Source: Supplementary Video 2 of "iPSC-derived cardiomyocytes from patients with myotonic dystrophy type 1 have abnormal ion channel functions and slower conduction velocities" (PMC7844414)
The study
The authors made cardiomyocytes from induced pluripotent stem cells (iPSC-CMs) of one healthy person and two patients with myotonic dystrophy type 1 (DM1), a disease caused by an expanded CTG repeat in DMPK. They compare RNA splicing, ion currents, action potentials and electrical conduction between the three lines.

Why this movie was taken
It shows representative optical mapping of action-potential propagation at the tissue level. Three panels, left to right: CTRL (healthy, five repeats), DM1-300 (patient with about 300 repeats, no cardiac abnormalities) and DM1-1300 (patient with about 1300 repeats, with a pacemaker). Each is an iPSC-CM monolayer on a coverslip, about day 30 of differentiation, at 37 °C, stained with the voltage-sensitive dye di-4-ANEPPS and paced at 1 Hz. Colours display the dye signal, which reports membrane voltage; no colour key is given. Recorded with a high-speed MiCAM03 camera. This is Supplementary Video 1 replayed in slower motion; the printed clock is in milliseconds (0 to 148 ms). The pacing site and spatial scale are not stated.

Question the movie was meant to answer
How does the electrical signal spread across each monolayer after a paced stimulus, and does its timing differ between the three lines?

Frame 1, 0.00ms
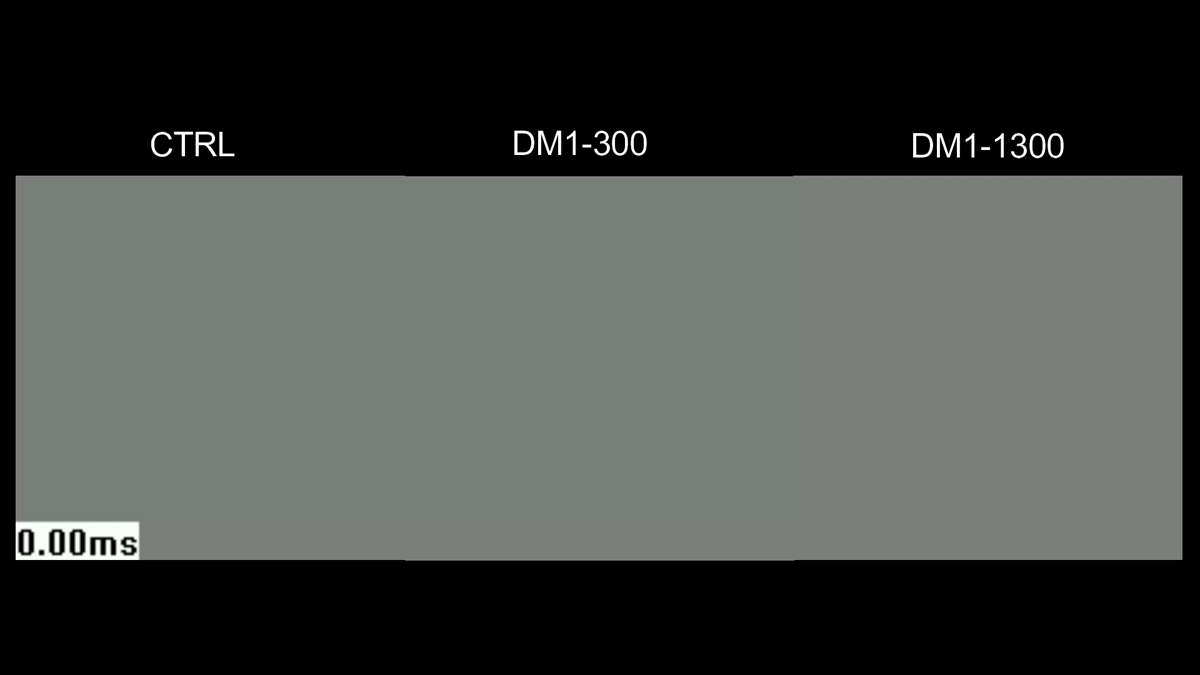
Each panel is a sheet of cardiomyocytes that should behave as one excitable tissue. A paced stimulus depolarises a few cells past threshold, their voltage-gated sodium channels (mainly Nav1.5) open, and the inward current drives the action-potential upstroke. Some of that current flows through gap junctions into resting neighbours and brings them to threshold in turn, so a wavefront crosses the sheet. Its speed depends on available sodium current, coupling and cell arrangement. iPSC-CMs are immature, usually with a less negative resting potential that leaves part of their sodium channels inactivated.

In DM1, expanded CUG repeats in DMPK RNA are known to sequester MBNL proteins and push splicing toward fetal patterns. In DM1 hearts this includes SCN5A, which encodes Nav1.5: the fetal form is less excitable and slows conduction in mice (PMC4831019). Even healthy iPSC-CMs can make mostly the fetal form (PMC10544896), so the switch has less room to act here. The movie tests whether wave timing differs between lines, though with one monolayer each, donor and culture differences could also contribute.

At 0 ms no wave is visible, but di-4-ANEPPS reports nothing else either: all three sheets are perfectly uniform, without recording noise or even an outline. This is probably the reference from which change is measured, so it cannot show that the cells are at rest or share a resting potential.

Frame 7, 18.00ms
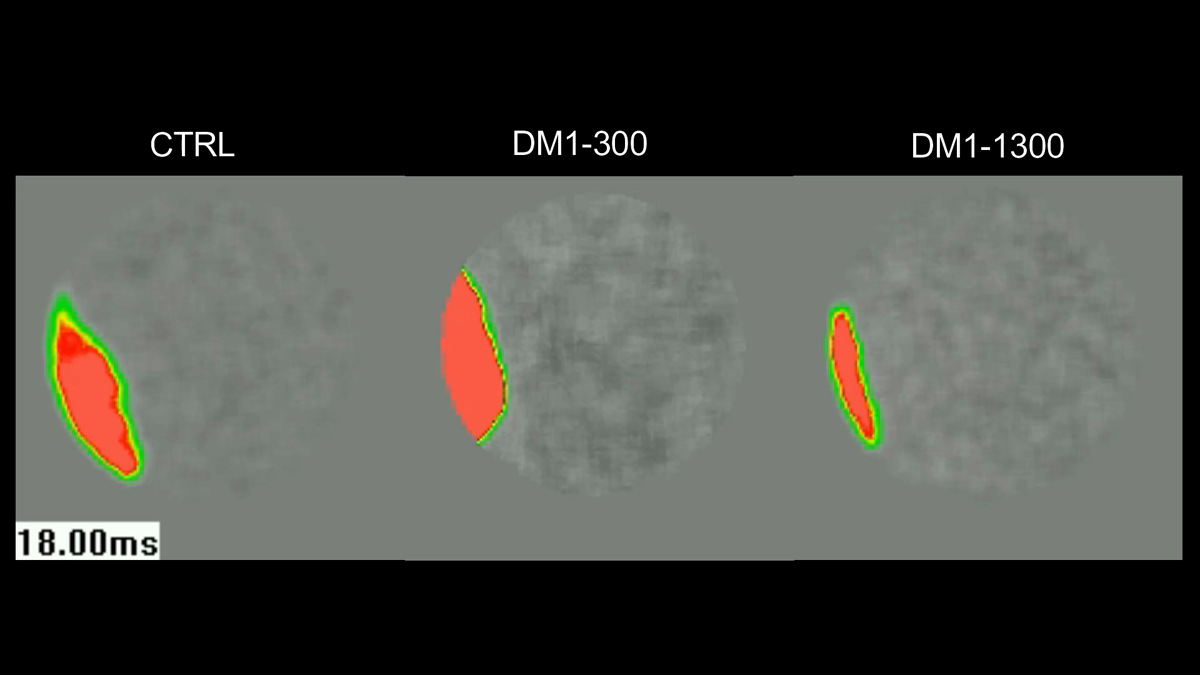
The paced stimulus has probably captured in all three sheets: cardiomyocytes at one rim, the same side in each, fire and begin recruiting their neighbours, though no stimulus mark is shown to confirm the link. By 4 ms di-4-ANEPPS reports depolarisation in a small rim patch of each sheet. By 18 ms CTRL and DM1-300 have each activated nearly a tenth of their area, reaching inward, whereas DM1-1300 has recruited only a narrow strip along the rim, about 4%. Cells behind each front stay depolarised, as expected early in a cardiac action potential.

DM1-1300 lags in two ways. Its signal builds more slowly, reaching the top display level by about 14 ms versus 8–10 ms in CTRL and 4 ms in DM1-300, and its front then barely advances. Less available sodium current or weaker coupling could do this, since a small group of active cells must charge many resting ones. Weaker or more distant stimulation could also delay the start, so conduction speed is better judged further from the rim. DM1-300's crisp border may reflect different smoothing or masking, not a steeper upstroke.

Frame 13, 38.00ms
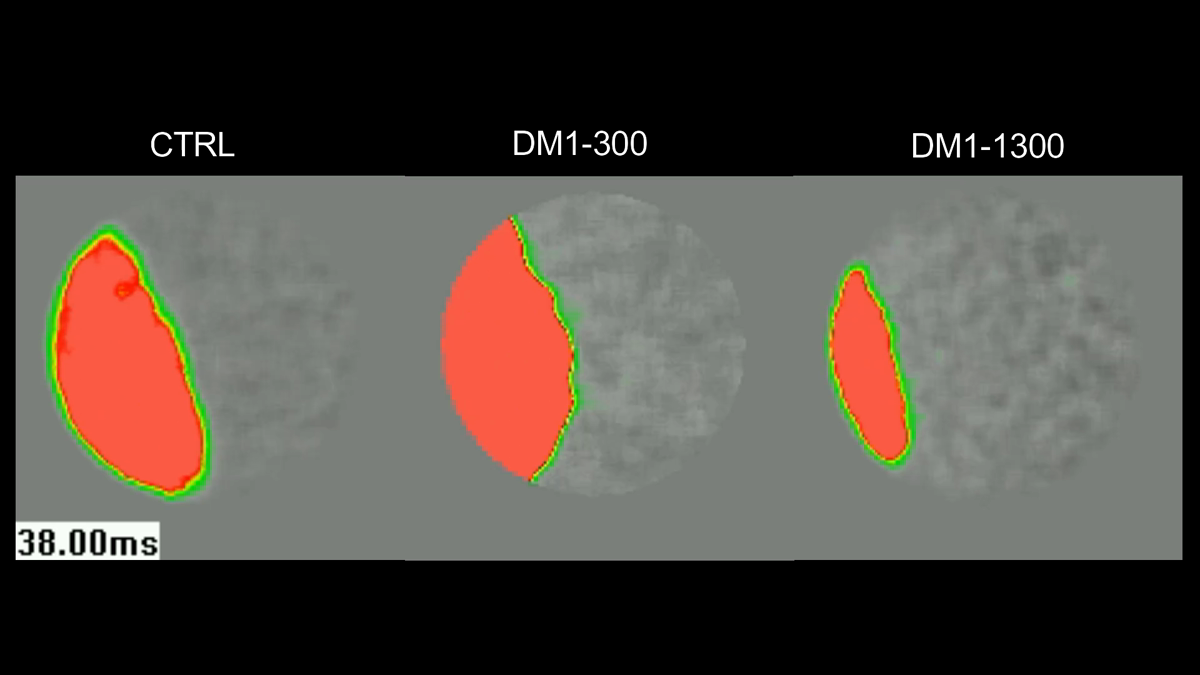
The wave is now propagating through all three sheets, each front recruiting resting cardiomyocytes ahead of it, but it travels more slowly in DM1-1300. Over these 20 ms the fronts in CTRL and DM1-300 each advance by nearly a quarter of the sheet's width, against roughly an eighth in DM1-1300. A late start alone would shift the wave in time without slowing it, so this strengthens the case for slower conduction, if the panels share one scale.

The DM1-1300 front stays continuous and fairly smooth, suggesting general slowing rather than patchy block. Reduced sodium current or weaker gap-junction coupling could both do this, and wave timing cannot separate them. DM1-300 keeping pace with CTRL shows that a DM1 expansion need not slow conduction.

In CTRL, the front notches around a small patch by 34 ms and closes past it by 38 ms, leaving a weaker spot: probably locally poorly coupled cells or non-myocytes, bypassed without stopping the wave.

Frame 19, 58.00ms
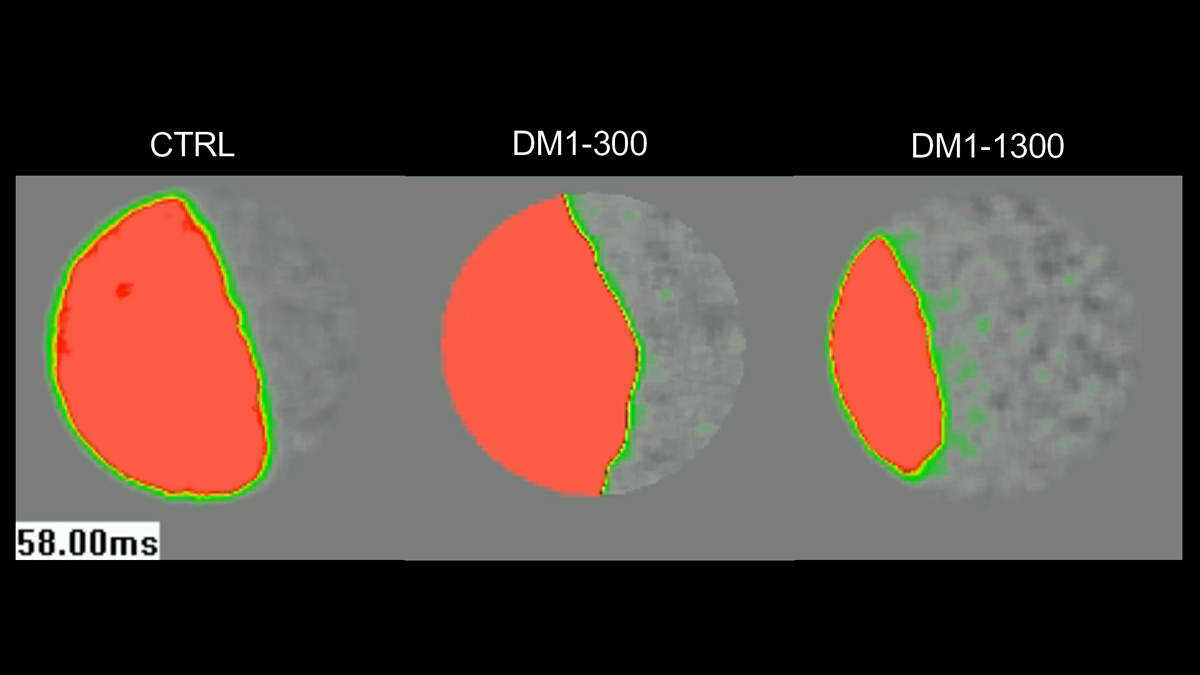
The three waves keep travelling at roughly steady speeds, so the gap between lines keeps widening. In these 20 ms CTRL and DM1-300 cardiomyocytes again recruit a fifth to a quarter of the sheet's width, carrying both fronts past midway, while DM1-1300 adds about an eighth and remains short of it. The DM1-1300 front is now long and nearly straight, so a small stimulated group driving too many resting cells no longer explains its pace well. That points to slow conduction in the tissue itself, though still not to sodium current over coupling.

Activated cells stay depolarised in all three sheets, consistent with the plateau, which in cardiomyocytes is sustained largely by L-type calcium current. CTRL's weak spot persists without delaying the front, and small patches along its first-activated rim also stay just below the top level.

Resting tissue ahead of the fronts slowly gains di-4-ANEPPS signal in DM1-1300 and, about as much, in DM1-300, but hardly in CTRL. In DM1-300 faint specks gather just ahead of the front at 44–48 ms; in DM1-1300 they become numerous by 58 ms, in a pattern that holds its place. Cells nearest the front could be partly charged through gap junctions. Further off, fixed recording texture with drift is likelier than new excitation sites. Since DM1-300 conducts at nearly CTRL speed, this rise need not slow the wave.

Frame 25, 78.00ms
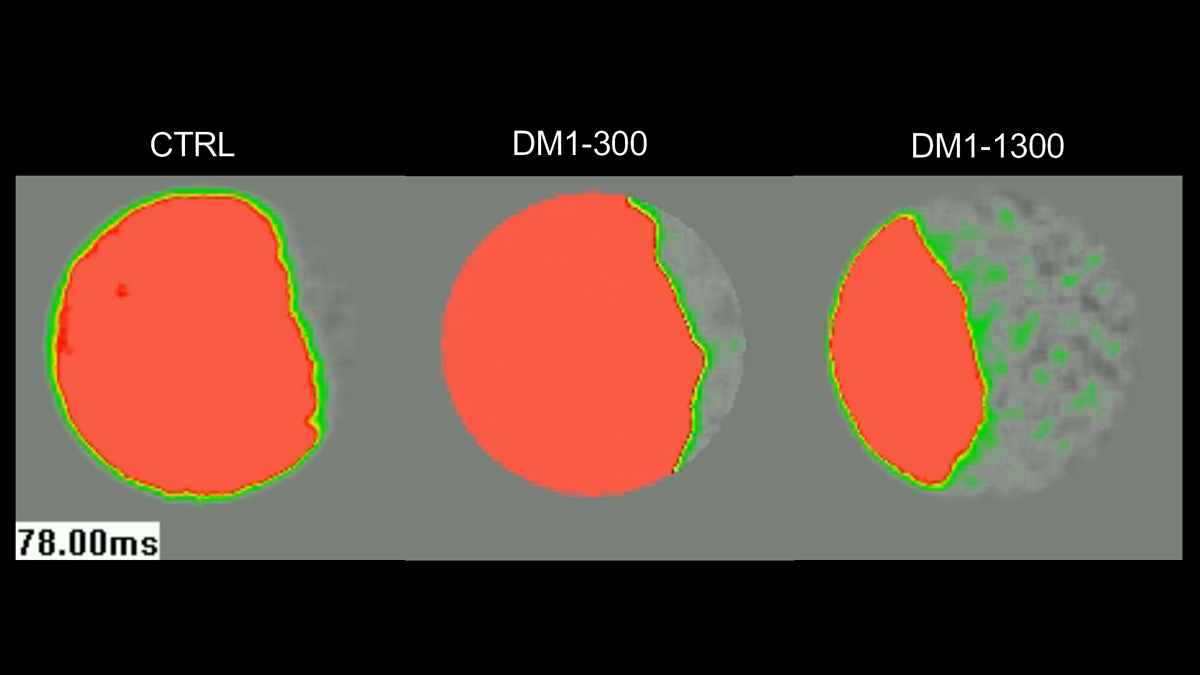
The waves are nearing the far rim in CTRL and DM1-300, while only the leading part of the DM1-1300 front has reached mid-sheet. Over these 20 ms the fronts recruit roughly a fifth of the sheet's width in CTRL and DM1-300, and about a seventh in DM1-1300. DM1-1300 remains the slowest, but its pace has crept up from about an eighth while CTRL's has eased, so the difference in speed is narrowing. DM1-1300 cardiomyocytes still reach midway about twice as late as those in CTRL, a delay that combines the late start with slower travel. No front stalls or breaks; a small notch in the leading CTRL edge from 74 ms suggests a locally slower patch.

In DM1-1300, weak di-4-ANEPPS signal thickens just ahead of the front, as expected if gap-junction current is charging resting cells gradually. Specks also grow and spread to the far rim, probably too far ahead for electrotonic current, though the scale is not given. Baseline drift in a noisy recording, or slow diastolic depolarisation, which iPSC-CMs can show, is likelier. A few faint specks also appear in the shrinking resting area of DM1-300 at 60–70 ms, so the rise is not peculiar to DM1-1300, although it is now strongest there. None becomes a second wavefront.

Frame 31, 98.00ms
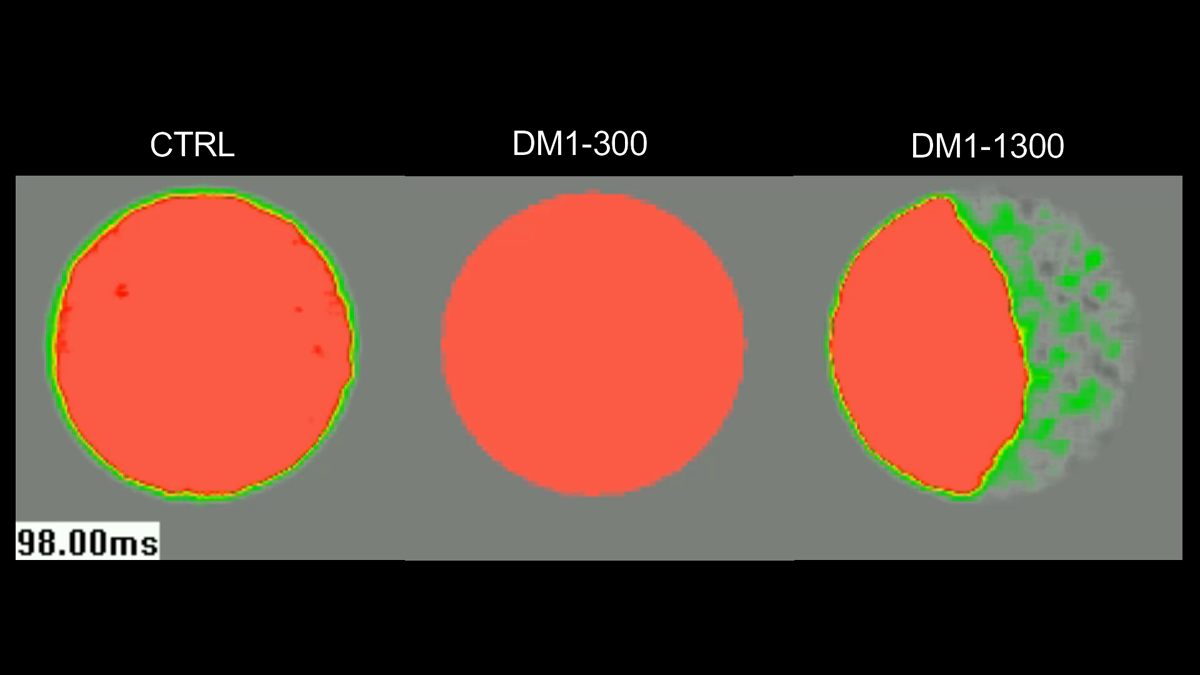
The wave has run out of resting tissue in CTRL and DM1-300, while DM1-1300 still has well over a third of its width to recruit. DM1-300 cardiomyocytes at the far rim are the last to fire, between 94 and 98 ms, and CTRL finishes at about the same time. Both waves end there because the cells behind are still depolarised: even the earliest-activated rim shows no repolarisation after more than 80 ms, so those cells should be refractory and the wave cannot turn back.

DM1-1300 advances by nearly a sixth of the sheet's width, about a third faster than between 18 and 38 ms but still short of the fifth the other lines managed. That favours slow conduction without local block, most marked near the first-activated side, and at this pace the wave would reach the far rim near 145 ms.

In CTRL, the front dents around a patch near the far rim at 84–88 ms; the patch then mostly fills in, so its cells fire late rather than fail.

Ahead of the DM1-1300 front, the patchy weak di-4-ANEPPS signal strengthens without launching a wave of its own, while the front has gradually quickened. Mild depolarisation could help by bringing resting cells nearer threshold, but a lengthening, straighter front, regional differences in coupling, or an optical offset could contribute, so drift and slow depolarisation stay unresolved.

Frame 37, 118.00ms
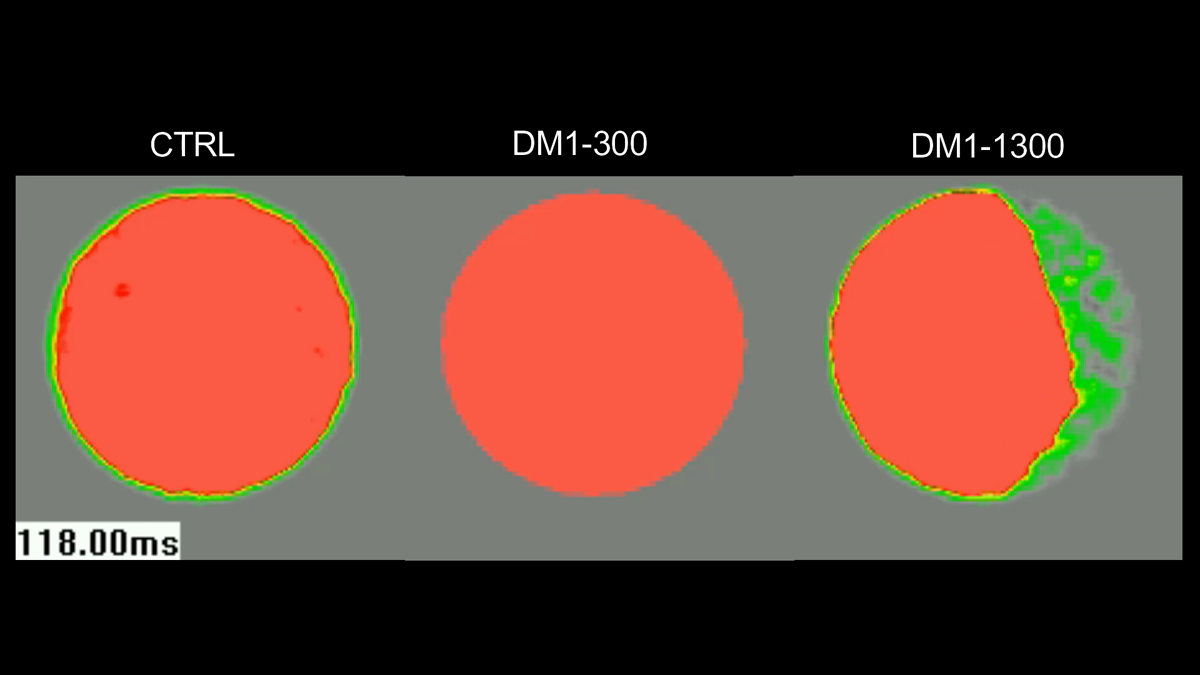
Only DM1-1300 is still conducting: its front recruits about another seventh of the sheet's width and leaves nearly a quarter of the sheet unactivated, about 20 ms after CTRL and DM1-300 were fully activated. The pace matches that of the previous 20 ms, above its early rate but still below anything seen in the other two sheets. The tissue is therefore slow in every region crossed so far, though not equally slow. Small bulges form along the front, but neighbouring cells soon catch up and the front stays continuous, so coupling is still good enough to even out local differences.

CTRL and DM1-300 do not visibly change. Their first-activated cells have now stayed depolarised for over 100 ms, as expected of a plateau, though a display at its top level could hide small voltage changes.

Ahead of the DM1-1300 front, the weak di-4-ANEPPS patches strengthen in fixed places, and a few reach an intermediate level without spreading. That argues against random noise. Slow depolarisation and drift remain possible, as does a motion artefact if contracting cells tug on resting tissue; such mapping often blocks contraction with blebbistatin (PMC10544896), but whether that was done here is not stated.

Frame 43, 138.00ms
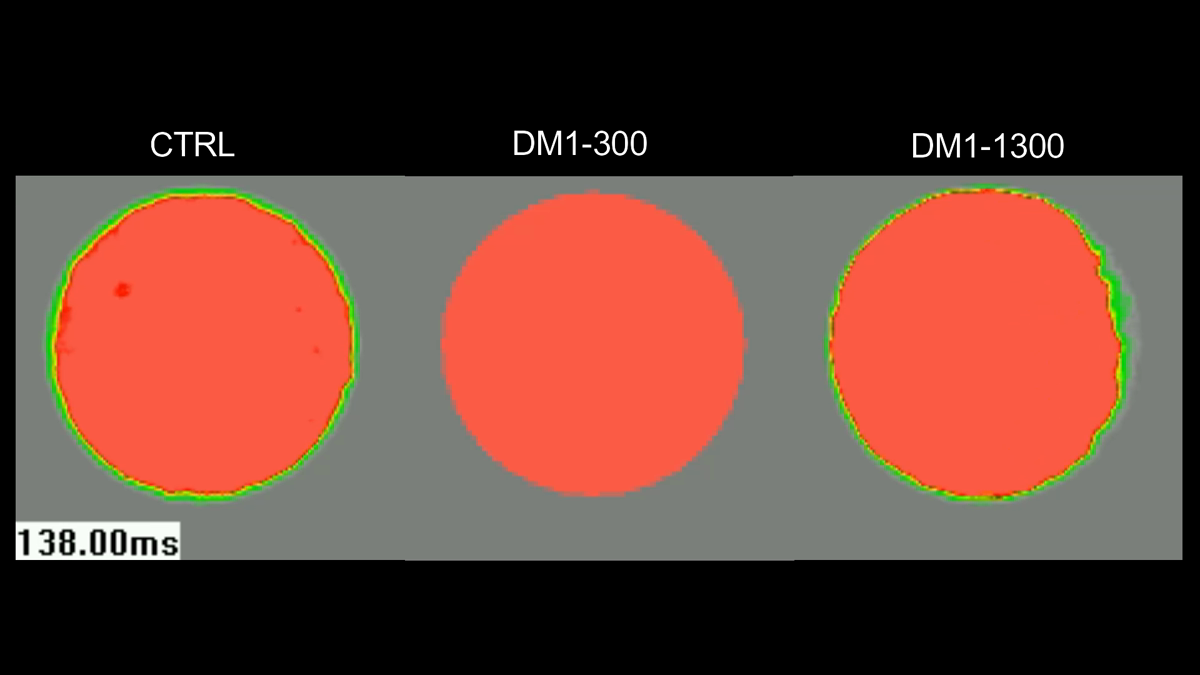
DM1-1300 has now almost completed its activation, some 40 ms after the other two sheets: its front recruits about another sixth of the sheet's width, leaving only a thin crescent along the far rim. The part of the front that had lagged moves furthest, a fifth or so of the width, so the wave straightens and then bends to fit the rim. This even finish again points to conduction that is slow throughout, with no terminal block.

The patches of intermediate di-4-ANEPPS signal reach high levels only as the front arrives, at 120–124 ms for one and about 134 ms for two near the rim, briefly making bulges. They are therefore not independent excitation sites. Partly depolarised cells may fire slightly early, but an optical offset would also make them appear early.

CTRL and DM1-300 do not visibly change. The first-activated DM1-1300 cells also remain depolarised after more than 120 ms, so the wave still finds no recovered tissue to re-enter.

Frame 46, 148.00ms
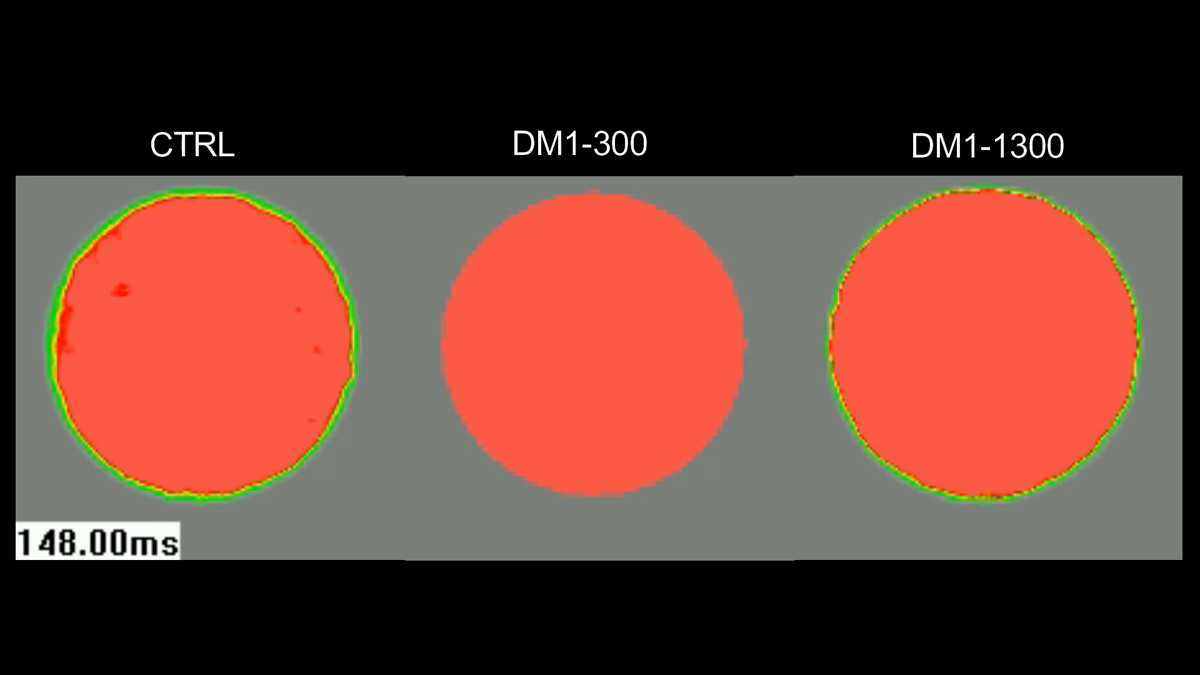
DM1-1300 cardiomyocytes at the far rim fire last and complete the wave: only a sliver is still below full signal at 144 ms, and by 148 ms the sheet is activated to its edge, close to the 145 ms its mid-course pace predicted. Crossing the sheet thus takes about 1.5 times as long as in CTRL and DM1-300, which finished near 98 ms. The late start explains only part of that gap. The lag behind CTRL was about 30 ms when a quarter of each sheet was activated, over 40 ms at half and about 50 ms at three-quarters, after which it barely grew, so the slowing was strongest early. DM1-1300 conducts slowly but completely, consistent with reduced sodium current, weaker coupling or both; other DM1 iPSC-CM lines have shown lower sodium current, less connexin 43 and slower conduction (PMC10544896). The delay fits that patient's need for a pacemaker, but one sheet per line cannot show that repeat length caused it.

In CTRL, the small patches along the first-activated rim that sit just below the top di-4-ANEPPS level look slightly larger at 144–148 ms. They have waxed and waned there since about 40 ms and now only just exceed that range, so this is no firm sign of decline from the plateau. DM1-300 shows no change.

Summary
Each sheet of cardiomyocytes conducts as one tissue: firing cells pass current through gap junctions, bringing resting neighbours to threshold, where sodium channels drive the next upstroke. The 0 ms image is a blank reference; by 4 ms di-4-ANEPPS reports depolarisation at one rim of each sheet. By 38 ms the wave has activated over two-fifths of the width along the middle of CTRL and DM1-300, but only about a fifth of DM1-1300. By 78 ms CTRL and DM1-300 are nearly crossed, while DM1-1300 is nearly halfway. CTRL and DM1-300 finish near 98 ms. DM1-1300 starts at about half their speed, quickens by about a third, and finishes by 148 ms. Every front stays continuous, with no lasting block or re-entry. Activated cells stay near the top display level, consistent with a plateau that keeps tissue behind the wave refractory. Repolarisation is not recorded.

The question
In each line the signal spreads as a single wave from one rim to the opposite rim, and its timing differs. DM1-1300 takes about 1.5 times as long as CTRL or DM1-300, which match closely. Between 38 and 78 ms its front covers just over a quarter of the sheet's width, against just over two-fifths in the others, so a late start alone cannot explain the delay. Most of the lag builds up early: about 30 ms behind CTRL at a quarter activated, over 40 ms at half and about 50 ms from three-quarters on. The movie answers clearly for these three sheets, assuming a shared scale, but only partly for the lines: there is one sheet per line, and neither repeat length nor sodium current is tested as the cause. In other DM1 iPSC-CM lines, slow conduction came with both lower sodium current and less connexin 43 (PMC10544896), so coupling deserves equal weight.

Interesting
First, di-4-ANEPPS signal rises slowly in resting tissue ahead of the wave. To about 60 ms it rises as much in DM1-300 as in DM1-1300, and hardly in CTRL; later it grows strongest in DM1-1300, in fixed patches, while that front quickens. Slow depolarisation could bring cells nearer threshold or inactivate sodium channels, but drift or motion is as likely (low confidence). DM1-300's nearly normal speed argues that the early rise alone does not slow the wave. Blebbistatin with ratiometric recording, plus microelectrodes, would separate these.

Second, DM1-1300 cells near the stimulated rim reach the top display level later (about 14 ms, against 4–10 ms), and the wave is slowest early on. Reduced excitability or locally weaker coupling is possible, but weaker stimulation or display scaling could explain the late start (low to moderate confidence). Pacing from the opposite rim, at matched multiples of capture threshold, would show whether the slow region stays in place or follows the electrode.

Third, a small CTRL patch delays the front locally at 34–38 ms and stays weaker to 148 ms, yet the wave passes it. It may contain non-myocytes or poorly coupled cells (moderate confidence for a fixed local difference, low for its cause). Staining the mapped sheet for troponin, vimentin and connexin 43 would show.

